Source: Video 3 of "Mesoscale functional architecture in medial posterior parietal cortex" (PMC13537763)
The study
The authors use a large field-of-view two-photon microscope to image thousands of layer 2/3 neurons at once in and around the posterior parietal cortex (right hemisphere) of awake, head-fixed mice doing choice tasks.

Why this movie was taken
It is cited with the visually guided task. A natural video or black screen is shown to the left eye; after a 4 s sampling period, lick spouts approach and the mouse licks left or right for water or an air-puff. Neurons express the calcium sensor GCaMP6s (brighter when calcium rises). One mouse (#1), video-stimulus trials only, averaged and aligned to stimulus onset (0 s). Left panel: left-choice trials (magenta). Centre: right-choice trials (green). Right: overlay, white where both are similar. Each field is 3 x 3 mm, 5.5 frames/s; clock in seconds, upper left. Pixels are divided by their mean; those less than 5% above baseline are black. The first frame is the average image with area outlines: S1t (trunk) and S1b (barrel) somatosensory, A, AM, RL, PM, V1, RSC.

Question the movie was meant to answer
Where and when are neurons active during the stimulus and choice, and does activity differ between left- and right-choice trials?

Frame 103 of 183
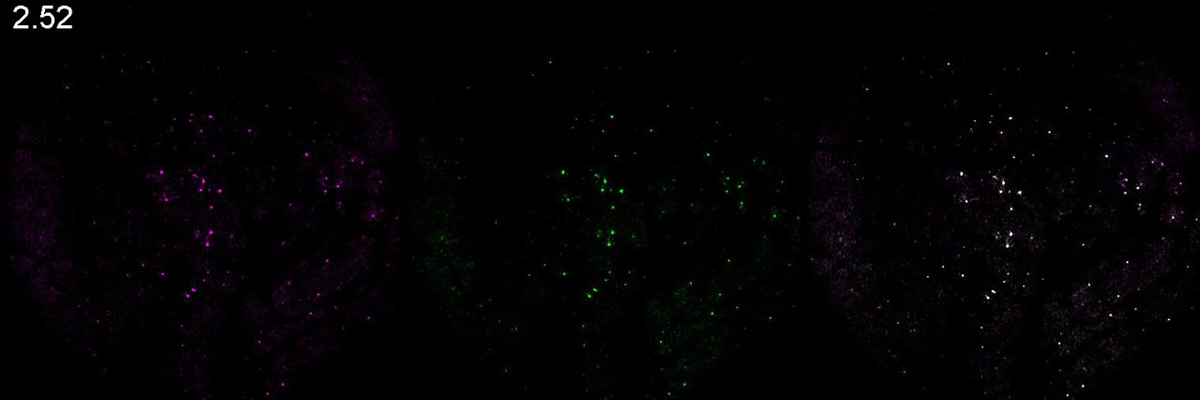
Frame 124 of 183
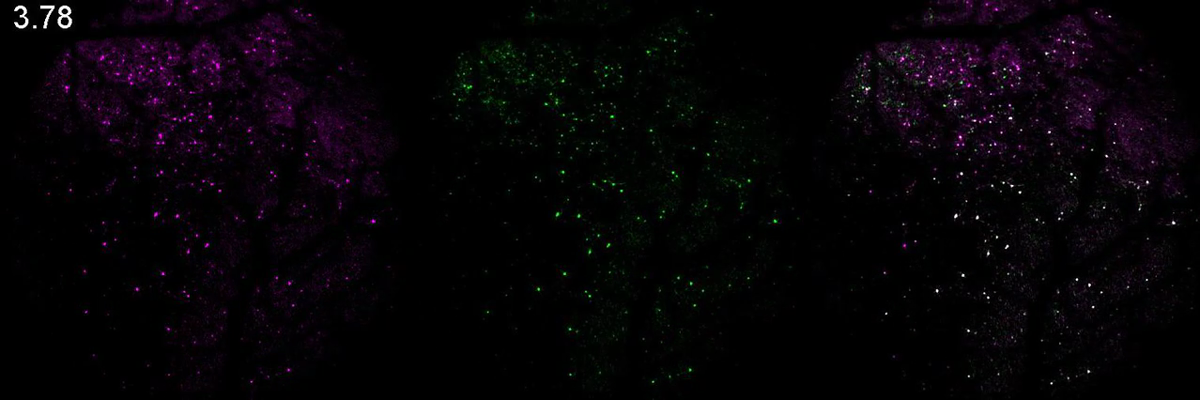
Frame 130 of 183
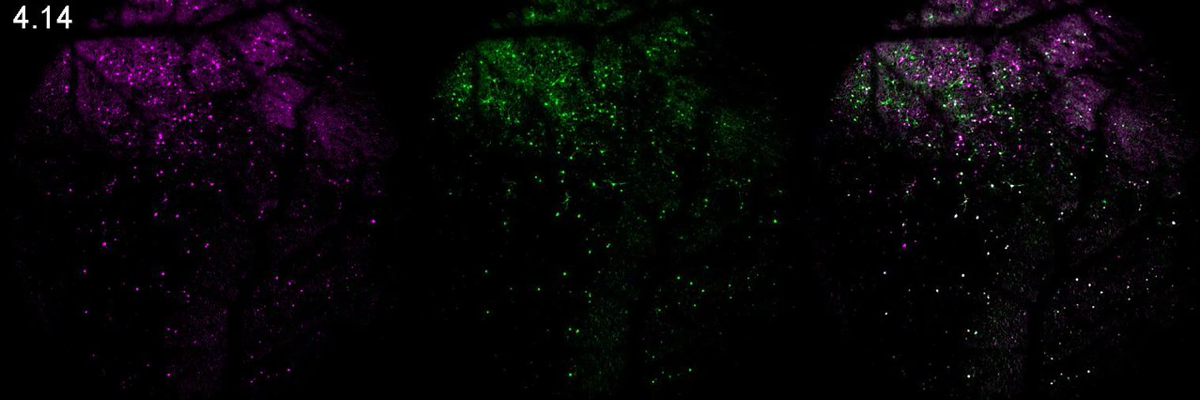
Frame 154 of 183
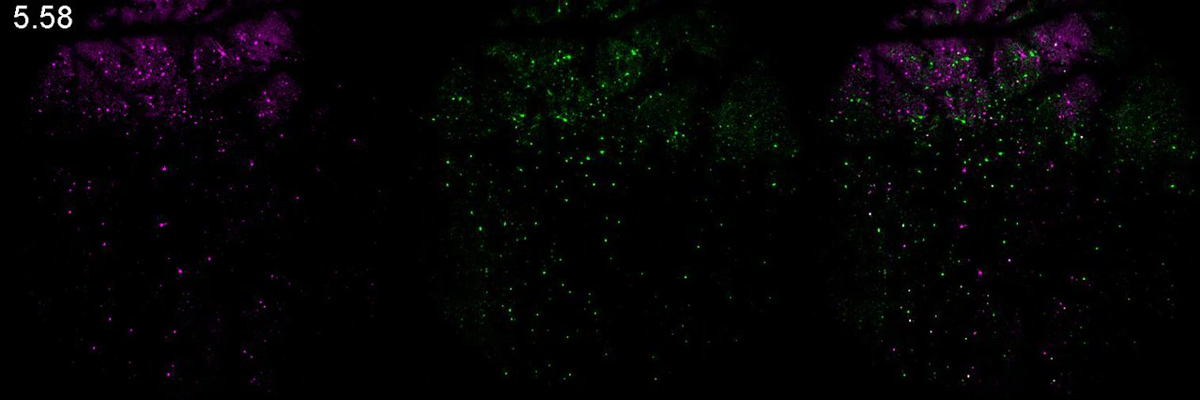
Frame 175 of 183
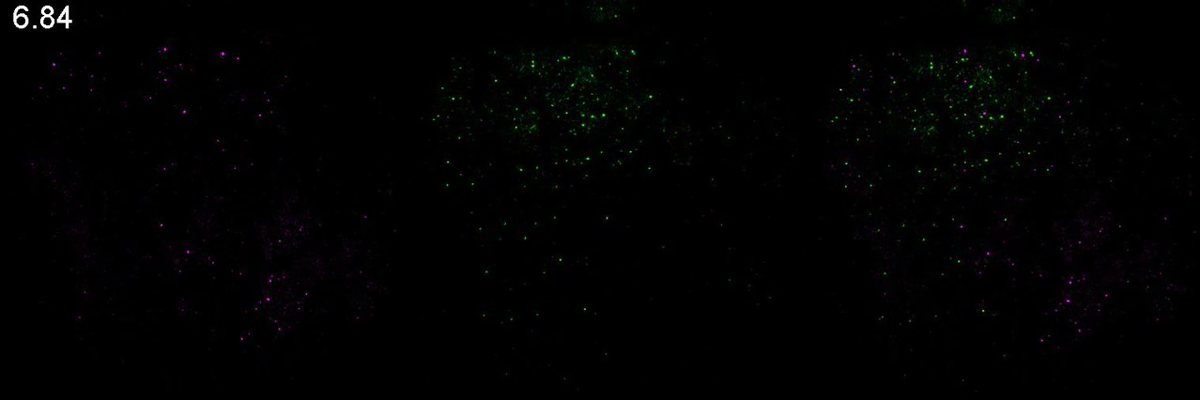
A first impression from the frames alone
One S1b patch reverses its choice preference in about a second while its neighbour does not. Seen: posterolateral S1b haze is first stronger before left choices (3.78-3.96 s), is present on both near 4.1-4.3 s, then fades on left while persisting or strengthening on right (4.7-5.2 s). Anteromedial S1b favours left throughout. The notes describe the split but not the sign reversal, which is more than an amplitude bias. Established: barrel cortex maps individual whiskers. Inference: the two choices may bring the same whiskers into motion or contact at different times, early on left and late on right, or a left-side suppression may follow an initial shared drive. A fixed choice code in this patch is unlikely.

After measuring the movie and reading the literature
Late whisker-cortex activity on wrong right-choice trials
In one mouse's averaged movie, the outer part of whisker cortex brightens first on left-choice trials and about 0.6-0.7 s later on right-choice trials, but because every right choice here was a mistake and every left choice was correct, the switch cannot be read as a change in choice preference.

First, what could not be tested. There are no black-screen trials, lick or puff times, whisker traces, trial counts or second mouse here. The pattern is seen once, in one averaged movie; its cause is inferred.

The pattern itself is real in the pixels. The posterolateral patch of whisker cortex is brighter on left-choice trials at 3.96 s (18.5 against 6.8) and on right-choice trials at 5.04 s (8.9 against 27.5), crossing between 4.32 and 4.50 s. With bright cells filtered out, 49 of 49 tiles in the patch reverse, against 0 of 20 and 3 of 16 in the two anteromedial patches. Saturation, gain and lateral motion do not explain this; axial motion and small trial numbers cannot be checked. The zone extends medially along the posterior border of S1. In its lateral part, left was already higher before 3.4 s, so some of the early lead is an older plateau.

It is mainly a haze signal. Of 41 bright spots, 26 reverse in raw brightness but only 2 after haze subtraction. I first took the weak match between early-left and late-right fine patterns (r = 0.21) as different cells. Controls do not support that: patterns change almost as much within one condition (0.27 and 0.51), and the two choices match well at the same moment (0.75).

The simplest description is a local delay. In the patch core, the right-choice curve is the left-choice curve 0.58 s later and 1.24 times larger (R2 0.99); anteromedial S1b and S1t shift by only 0.02-0.18 s, so one delay for the whole trial would not remove the effect. This supports the reader's 'early on left, late on right'. It does not show a preference changing sign.

What the reader missed is the task rule. With the video on, left was correct and right was wrong, and punishment was an air-puff. 'Right choice' here means error. A puff, a flinch or post-error whisking could drive the late rise; so could the same contact coming later. Late visual-cortex activity after left choices fits the video lasting longer after correct choices, but the early off-response expected after errors was not found.

The source text read does not discuss this; no figure could be opened. Barrel-cortex cells responding to missing reward after false-alarm licks are published (PMC7883307). Only the local timing remains as new. The decisive test is black-screen trials: an error response should then follow left choices.

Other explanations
1. Same whisker input, merely later on right trials (the reader's main idea). For: R2 0.99 delayed-copy fit in the PL core; same-time pattern match 0.75. Against: one trial-wide delay fails, so the delay must be local to PL and the posterior border; peak-aligned fine pattern only 0.40. About 30% as sole cause.
2. Left-side suppression after shared drive. For: PL left falls from 4.3 s while AM1 stays high. Against: below-threshold pixels are set to zero so suppression cannot be seen; the right peak is also higher and later. About 5%.
3. Display, normalisation or few-trial artefact. For: each pixel divided by its own mean, 5% cut, no error bars, error trials possibly few. Against: no gain difference can make curves cross in 49 of 49 PL tiles but 0 of 20 AM1 tiles; negligible saturation. Trial-sampling noise cannot be tested. About 10%.
4. Brain motion. Against: lateral shift 0.1 px or less over time and 0.2 px between conditions. Axial shift near the window edge cannot be excluded. About 5%.
5. Choice code in PL that changes sign. Cannot be separated from outcome here; no evidence specific to it. Under 5%.

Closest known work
Nearest: PMC7883307 (opened): in L2/3 barrel cortex some neurons respond after false-alarm licks to the absence of reward, others after rewarded licks; responses follow the lick. Same: post-lick outcome-dependent activity in the same layer and area. Differs: go/no-go whisker task, no left/right ports, false alarms delayed the next trial, no split between neighbouring patches. What is left as new: only the local 0.6-0.7 s later rise in one posterior strip during a visual task, in one averaged mouse.
PMC6859494 (opened): lick direction could be decoded from tongue-jaw motor cortex but not whisker S1 (0-200 ms window); against a pure lick-direction code. PMC8285666 (opened): delay-period activity across cortex largely explained by anticipatory movements; similar to the rise before 4 s here. PMC12365232 (opened): S1/A/RL, two lick ports, errors neither rewarded nor punished; no such reversal in passages read. PMC10860602 (abstract only): whisking-related activity in barrel cortex.

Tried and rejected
One global latency shift: mean R2 0.62. Saturation or gain: negligible saturation, and gain cannot make a crossing. Panel misregistration: about 1.6 px offset, so only the overlay was used. Lateral motion: 0.2 px or less. Different cells in the two phases: not supported after within-condition and same-time controls. Single cells switching sign: 2 of 41 after haze subtraction but 26 of 41 raw, so not decidable. Early video-off response on right trials as an outcome clock: r = -0.14, came out against. Trial sorting in Video 1: no labels.

